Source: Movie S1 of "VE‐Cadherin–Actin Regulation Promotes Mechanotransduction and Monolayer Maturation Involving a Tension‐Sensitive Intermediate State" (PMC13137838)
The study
The authors grow monolayers of human umbilical vein endothelial cells (HUVECs), expose them to fluid shear stress in a transparent cone-and-plate flow device, and study VE-cadherin, actin and integrins.

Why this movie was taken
It records confluent cultures (10^5 cells/cm2) before and early after flow starts. Flow is unidirectional, raised gradually to 18 dyn/cm2 over 10 min. Left: phase contrast (PhaCo). Middle: LifeAct-mCherry, reporting actin filaments. Right: VE-cadherin-EGFP, reporting the cell-cell adhesion protein VE-cadherin. Both are shown in grey. The columns show different fields. Yellow boxes mark the areas enlarged below; an enlarged phase-contrast view is present by the end. Clocks (hh:mm:ss) read 00:00:00 static at first and 00:30:00, 00:26:30 and 00:28:00 shear stress, left to right, at the end. White arrowheads give flow direction, which differs between panels; yellow arrows are authors' marks. Images were taken every 10-20 s. Scale bars: 100 and 50 µm (phase contrast), 20 and 10 µm (fluorescence).

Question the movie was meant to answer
Do cell shape, cell borders, actin filaments and VE-cadherin change during the first half hour of flow, and if so how and when?

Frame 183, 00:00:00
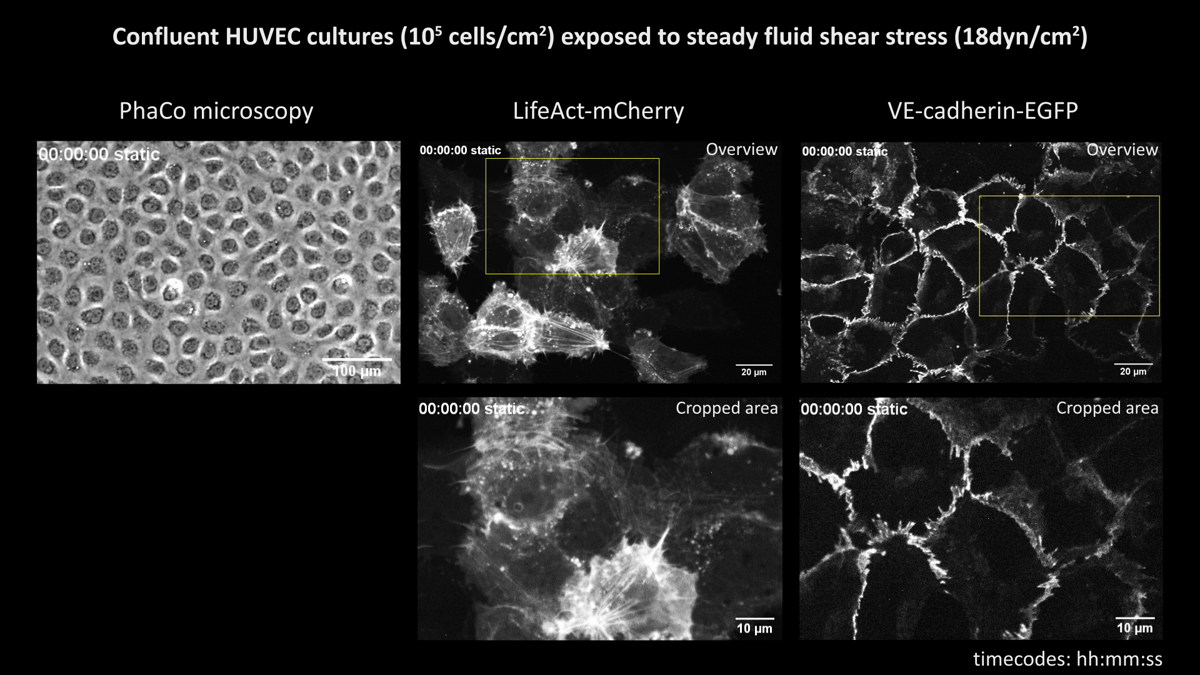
These endothelial cells form the one-cell-thick lining that separates blood from tissue, and here the HUVEC monolayer is at rest, before any flow. VE-cadherin molecules on neighbouring cells bind each other across the border and connect through catenins to actin, so each junction both seals the layer and carries tension. In other work, flow drag is sensed by apical structures, a junctional complex of PECAM-1, VE-cadherin and VEGF receptors, and basal integrins, and cells elongate and align over many hours. The experiment asks what the junctions and cytoskeleton do much earlier, in the first half hour.

At present the cells are packed as a cobblestone of compact polygons with rounded nuclei and no shared axis, as expected without a directional force. VE-cadherin outlines nearly closed borders, but many are serrated, with short spikes pointing into the cells. Such spikes probably mark sites where actin bundles pull on the junction, so the resting contacts already look under tension and are likely to be remodelling. LifeAct shows varied actin: bundles radiating through one cell with a spiky margin, long stress fibres in others, a weaker meshwork elsewhere. Dark areas between labelled cells are probably neighbours expressing little reporter rather than gaps, given the confluence. The fields differ, so actin and VE-cadherin cannot be matched cell by cell.

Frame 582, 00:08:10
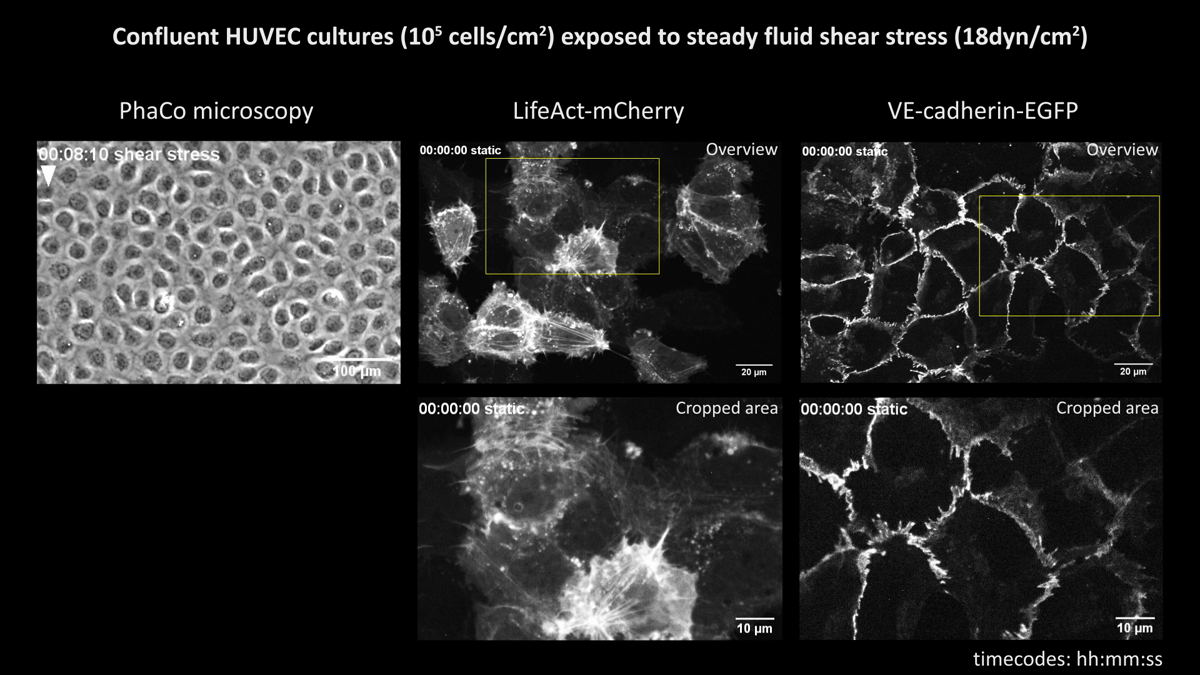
Within about eight minutes of flow, while shear is probably still being ramped up, the monolayer begins to change at its cell borders without reorienting. Over ten static minutes the cells barely altered. At 1:30 of flow the whole field looks slightly softer, probably a focus shift as flow starts, and it recovers over the next minutes. By 8:10, fine dark lines between neighbours cover almost twice the area they did before flow, whereas the bright rims around cell bodies are only back at their static level. Phase contrast responds to thickness, so the contacts have probably become thicker or steeper, through a change in how thin margins overlap, actin gathering at the junctions, or a shift in contractile tension. Remaining focus change could add to it.

The cells keep their neighbours and their compact cobblestone shape, with no visible elongation along the flow and no obvious gaps. Early sensing therefore seems to act locally on borders before any alignment. LifeAct and VE-cadherin are still held at their static starting images, so they cannot yet say which molecules are responding.

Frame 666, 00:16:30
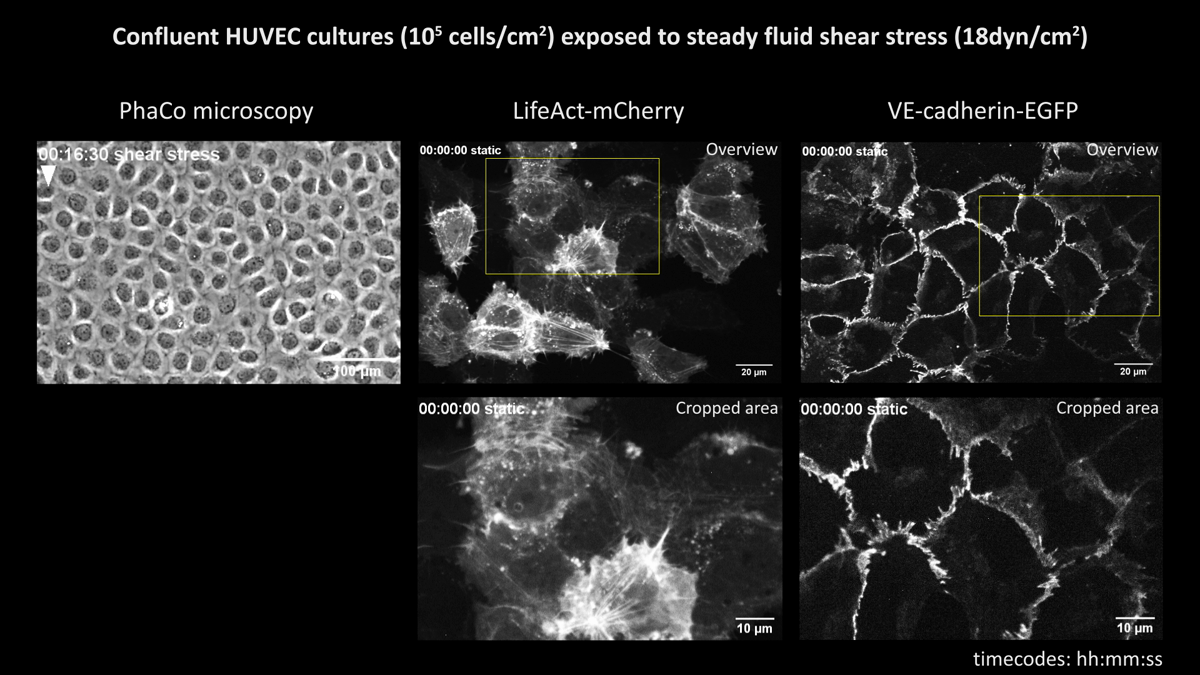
The monolayer now gains relief around its cell bodies as well as at its borders, and its cells still show no sign of turning toward the flow. The ramp should end near 10 minutes, so the cells now probably feel the full 18 dyn/cm2. Bright rims around cell bodies exceed their static level from about 10 minutes, and fine dark borders keep increasing until about 13:30, when they cover nearly three times the area seen before flow; both then level off. This gradual course with a plateau fits cells rounding up slightly around their nuclei and rearranging overlapping margins. Stronger cortical contraction could do this, and so could release of the inner fibres that hold a cell flat; phase contrast cannot choose. A single focus jump at flow onset is a less likely explanation, though slow focus drift remains possible.

Nuclei stay rounded, cells keep their neighbours, and no obvious gaps open, so adhesion seems to hold at this resolution while the borders adjust. Whether VE-cadherin or actin reorganizes there remains untested, since both reporters are still at their static images.

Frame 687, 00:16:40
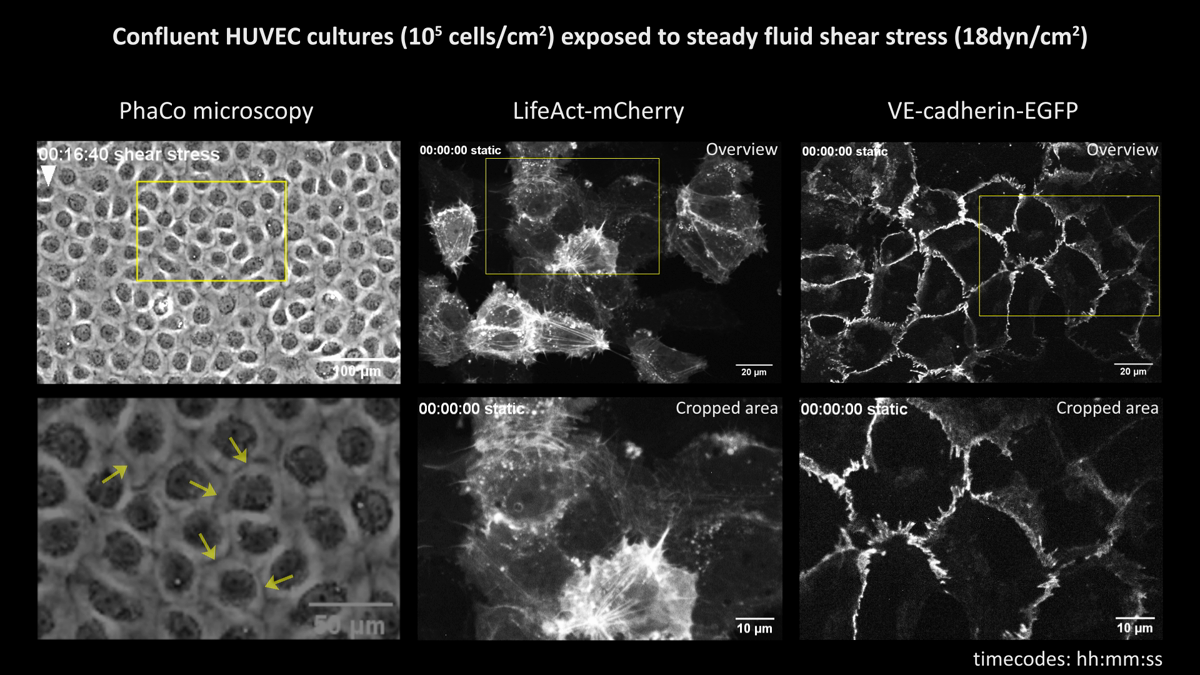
The monolayer does not visibly change in these ten seconds, as expected for a response that has built up over many minutes. The movie pauses to enlarge part of the phase-contrast field, and the authors' arrows point into the zone between neighbouring nuclei. Here, short, curved dark lines run through the thin parts of the cells, and pale rims flank some cell bodies. The cells still meet without obvious holes, so the response under way looks like remodelling of contacts that remain joined, not loss of adhesion.

Such lines could be folds or steps where one cell's thin edge overlaps its neighbour, or edges thickened as actin gathers along the junction. Phase contrast reports optical thickness, so it cannot separate these or show where VE-cadherin sits. If junctional actin is building up, LifeAct might later show a stronger border line and VE-cadherin might form straighter, less serrated contacts; both reporters are still at their static images.

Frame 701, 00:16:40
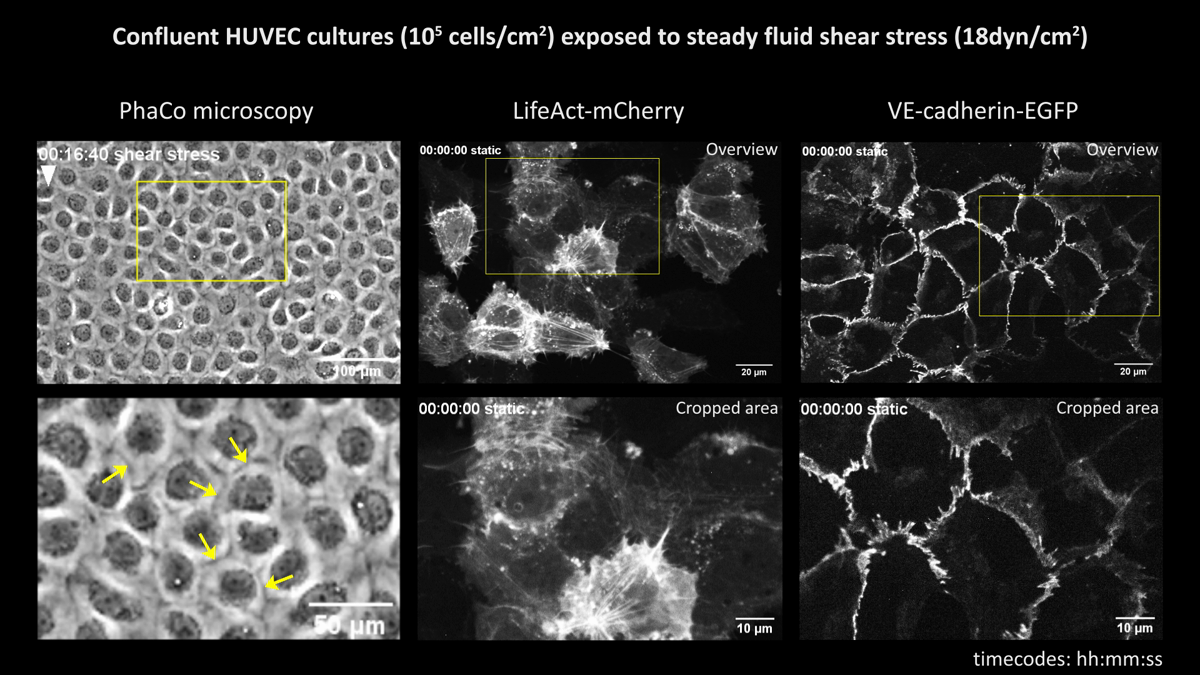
The monolayer has not changed here: the clock stays at 00:16:40 and the same phase-contrast image is only being shown more clearly, so brighter cell rims in the enlargement are not a new response to flow.

At full contrast, some of the marked lines curve closely around individual nuclei, only a few micrometres away. They could be cell-cell borders, but also the shoulder where the thick cell body slopes down to its thin margin. Either reading fits cells that have become steeper around the nucleus while staying joined without obvious holes; the force behind it is not visible. Nuclei remain round and show no shared axis, so this early response still comes before alignment of the cells. VE-cadherin would locate the true borders, but both reporters remain at their static images.

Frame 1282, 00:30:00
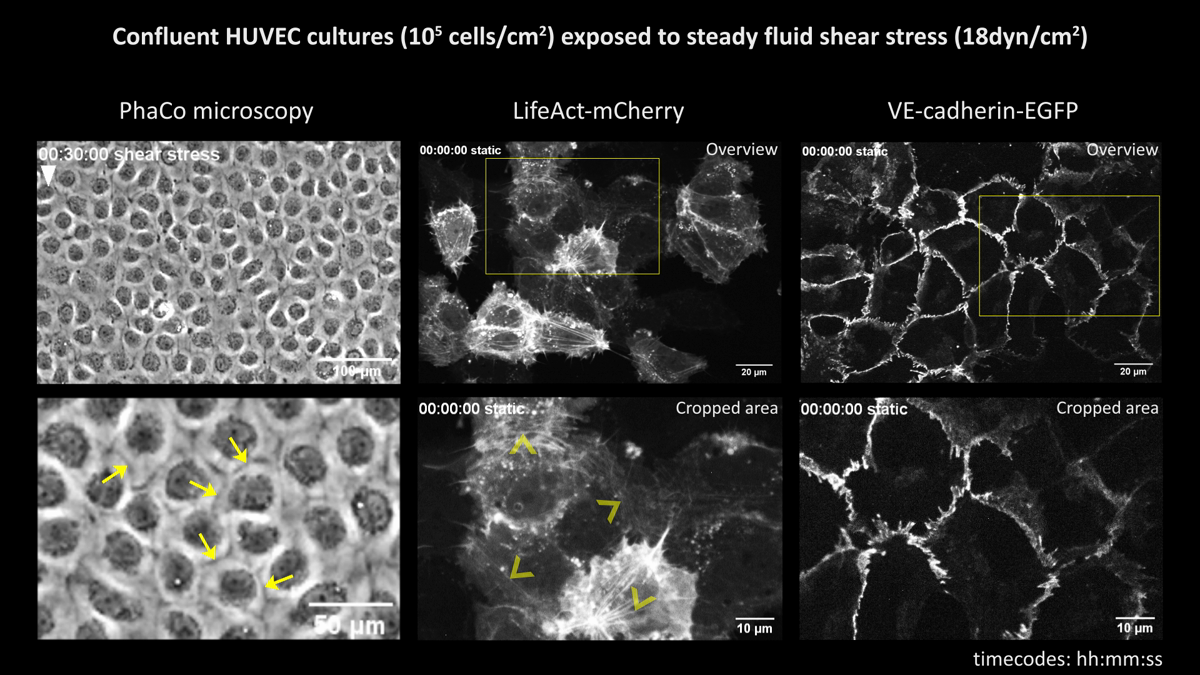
The monolayer holds its new surface relief to the end of the phase-contrast record, and its fine border lines begin to run along the flow while the cell bodies do not. From 16:40 to 30:00 the rims and the total amount of dark border line stay level, so most of the relief response came by about 13:30. The lines themselves reorganize: the share lying within 30 degrees of the flow axis was about 32% before flow, where chance gives 33%, and 38% at 16:30, then reaches about 48% by 23:20 and stays there. Small dark points between cells roughly double in number. Margins or overlaps parallel to flow may be strengthened while crosswise ones flatten, though the lines could partly be thin folds or trailing cell edges. Nuclei keep their compact shape without a shared axis, and no obvious gaps open, so adhesion withstands about 20 minutes at probably full load. In other work, whole-cell alignment takes many hours.

Actin has not yet been tested: LifeAct is still at its static image, where the authors now mark inner bundles and fine fibres crossing several cells. These are probably the fibres to watch once flow starts.

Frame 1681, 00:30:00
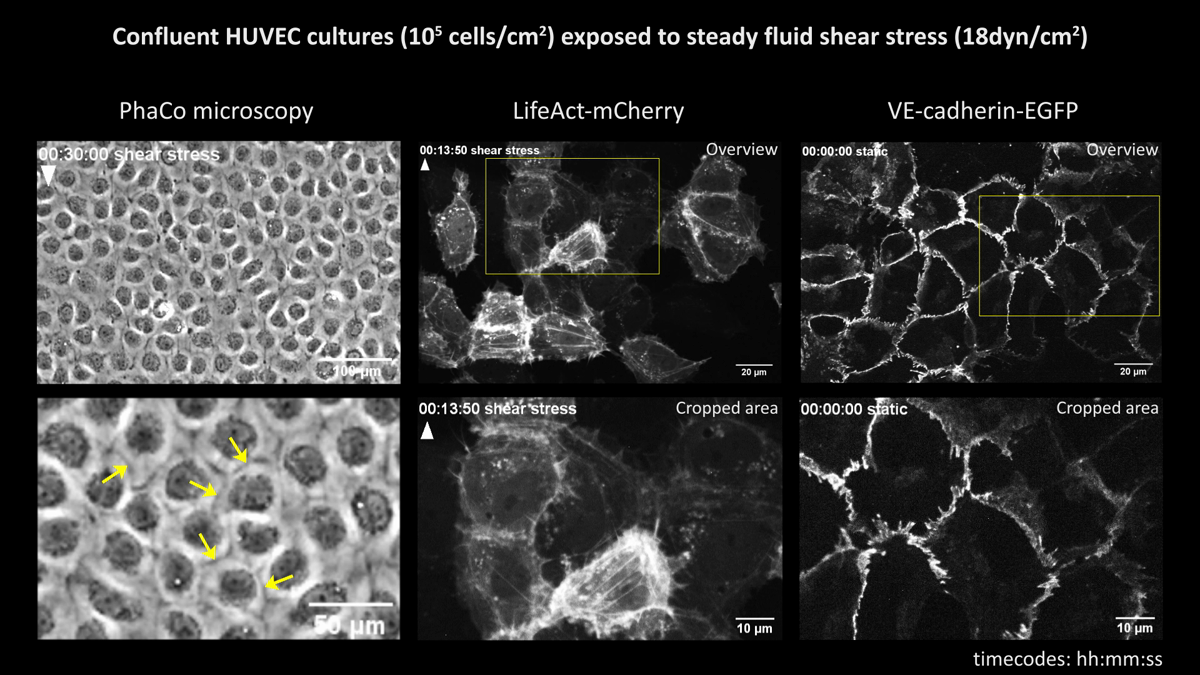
LifeAct now shows the endothelial cells shifting actin toward their edges during the flow ramp and just after it. Through 20 static minutes the cells keep their inner fibres, and the rim of the upper of two stacked cells stays about 1.6 to 1.7 times as bright as its interior. Under shear this ratio reaches 2.0 by about 3 minutes and 2.4 by 5:30, when a cortical ring forms, while the interior loses about a third of its signal by 13:50, against about an eighth for the whole field. The border between the stacked neighbours becomes a thin, nearly continuous line by 9:10, then broadens again and is partly doubled at 13:50, so it is still remodelling. The brightest cell, whose bundles first radiated to a broad margin, becomes a compact polygon with roughly parallel bundles and a strong edge; short spikes remain around several cells, probably retraction fibres or filopodia.

Junctional actin may assemble as inner fibres are released, or cortical actomyosin may tighten; LifeAct shows filaments, not tension. Part of the brightest cell's reshaping is probably spontaneous, as its bundles already change before flow, and a focus change could weaken inner fibres. The bundles do not share one axis along the flow. Dim neighbours still fill spaces between bright cells, so retraction need not mean gaps.

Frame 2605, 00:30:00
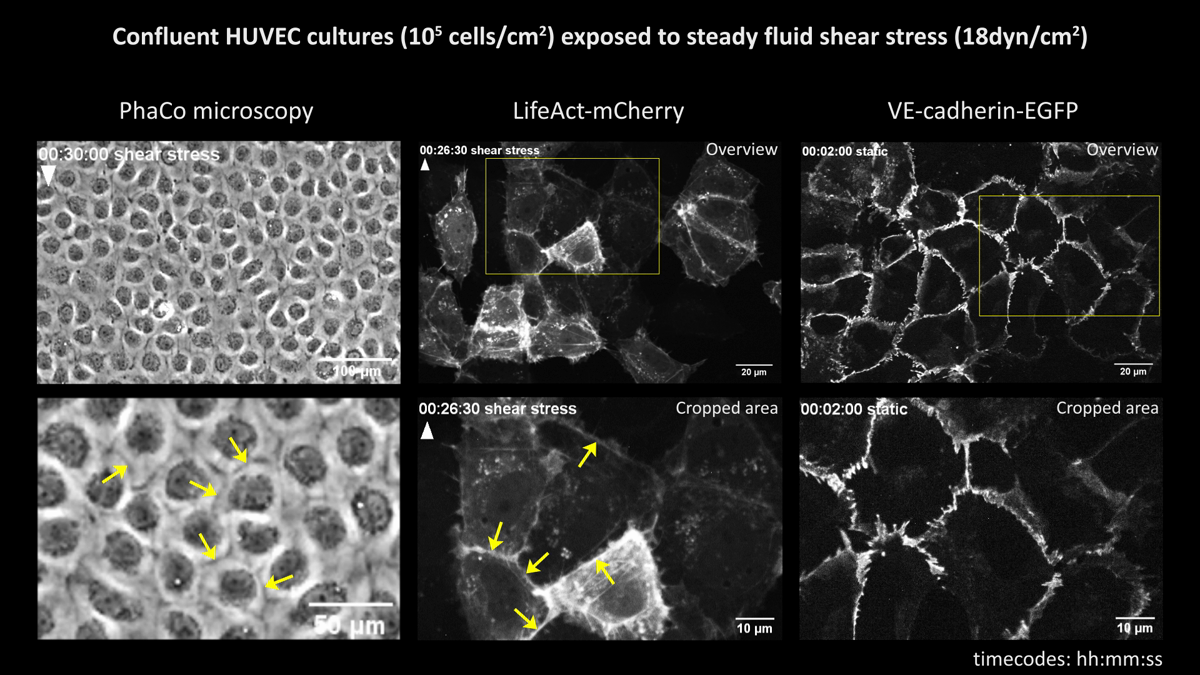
The endothelial cells consolidate the actin shift to the cortex under what is probably full shear. At 15:40 the authors mark spiky, partly sheet-like edges on the upper stacked cell and on its large, dim neighbour, so small protrusions still push over adjoining cells while the cortex strengthens. From about 19 minutes these edges become smoother. The border between the stacked neighbours, still broad and partly doubled at 13:50, narrows from about 3 to 1.3 micrometres and by 26:30 is a bright line that continues along the lower cell's edge. The brightest cell has straighter sides and a dense rim, and its parallel inner bundles have weakened, though some remain. A thin line also outlines part of the large, dim neighbour.

This pattern fits actin assembling along retained contacts as protrusion slows. Its cause could be stronger cortical contraction or release of inner fibres, and the slow fall of the whole LifeAct field suggests that bleaching or focus adds to the interior fading. The cells still share no axis along the flow. VE-cadherin has advanced only to 2:00 static: borders stay serrated but shift locally, so some junction remodelling precedes flow.

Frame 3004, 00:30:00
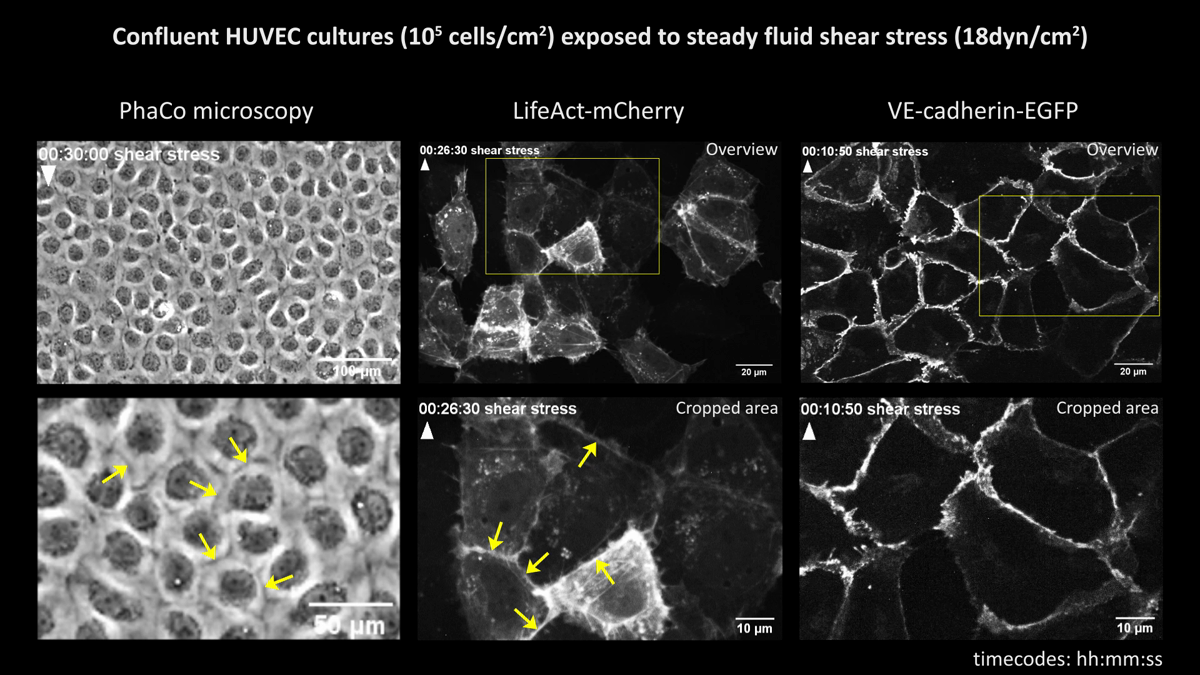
VE-cadherin now shows the endothelial junctions changing from serrated, partly broad contacts toward longer, smoother lines during the flow ramp. Before flow, the cells already remodel their borders: a broad VE-cadherin patch on the enlarged diagonal border at 2:00 static narrows by 8:00, the authors outline three other patches, and a new patch forms at the diagonal's upper end by 14:00. These are probably plaques where a small actin-driven lamellipodium overlaps a neighbour and new VE-cadherin bonds form (PMC7815704). Despite this turnover, the overall serration stays level through 14 static minutes.

At 2:00 of shear the borders are still mostly serrated. By 4:30 to 6:30 the diagonal border has straightened, and by 10:50 it is smoother, the right-hand patch has largely thinned to a line, and serration across the field is about 15% below its static level. Less protrusion and more actin running along the border would explain this and fit LifeAct. Crosswise pull on the contacts may therefore have eased, or tension along them risen.

The response is uneven: spikes persist on several borders, and patches remain at some corners. One lower contact parts above a dark oval area: only thin strands bridge it at 2:00 to 4:30. The oval was already present before flow and is edged by faint VE-cadherin, so it is probably a low-expressing cell wedging in. The cells do not align with flow.

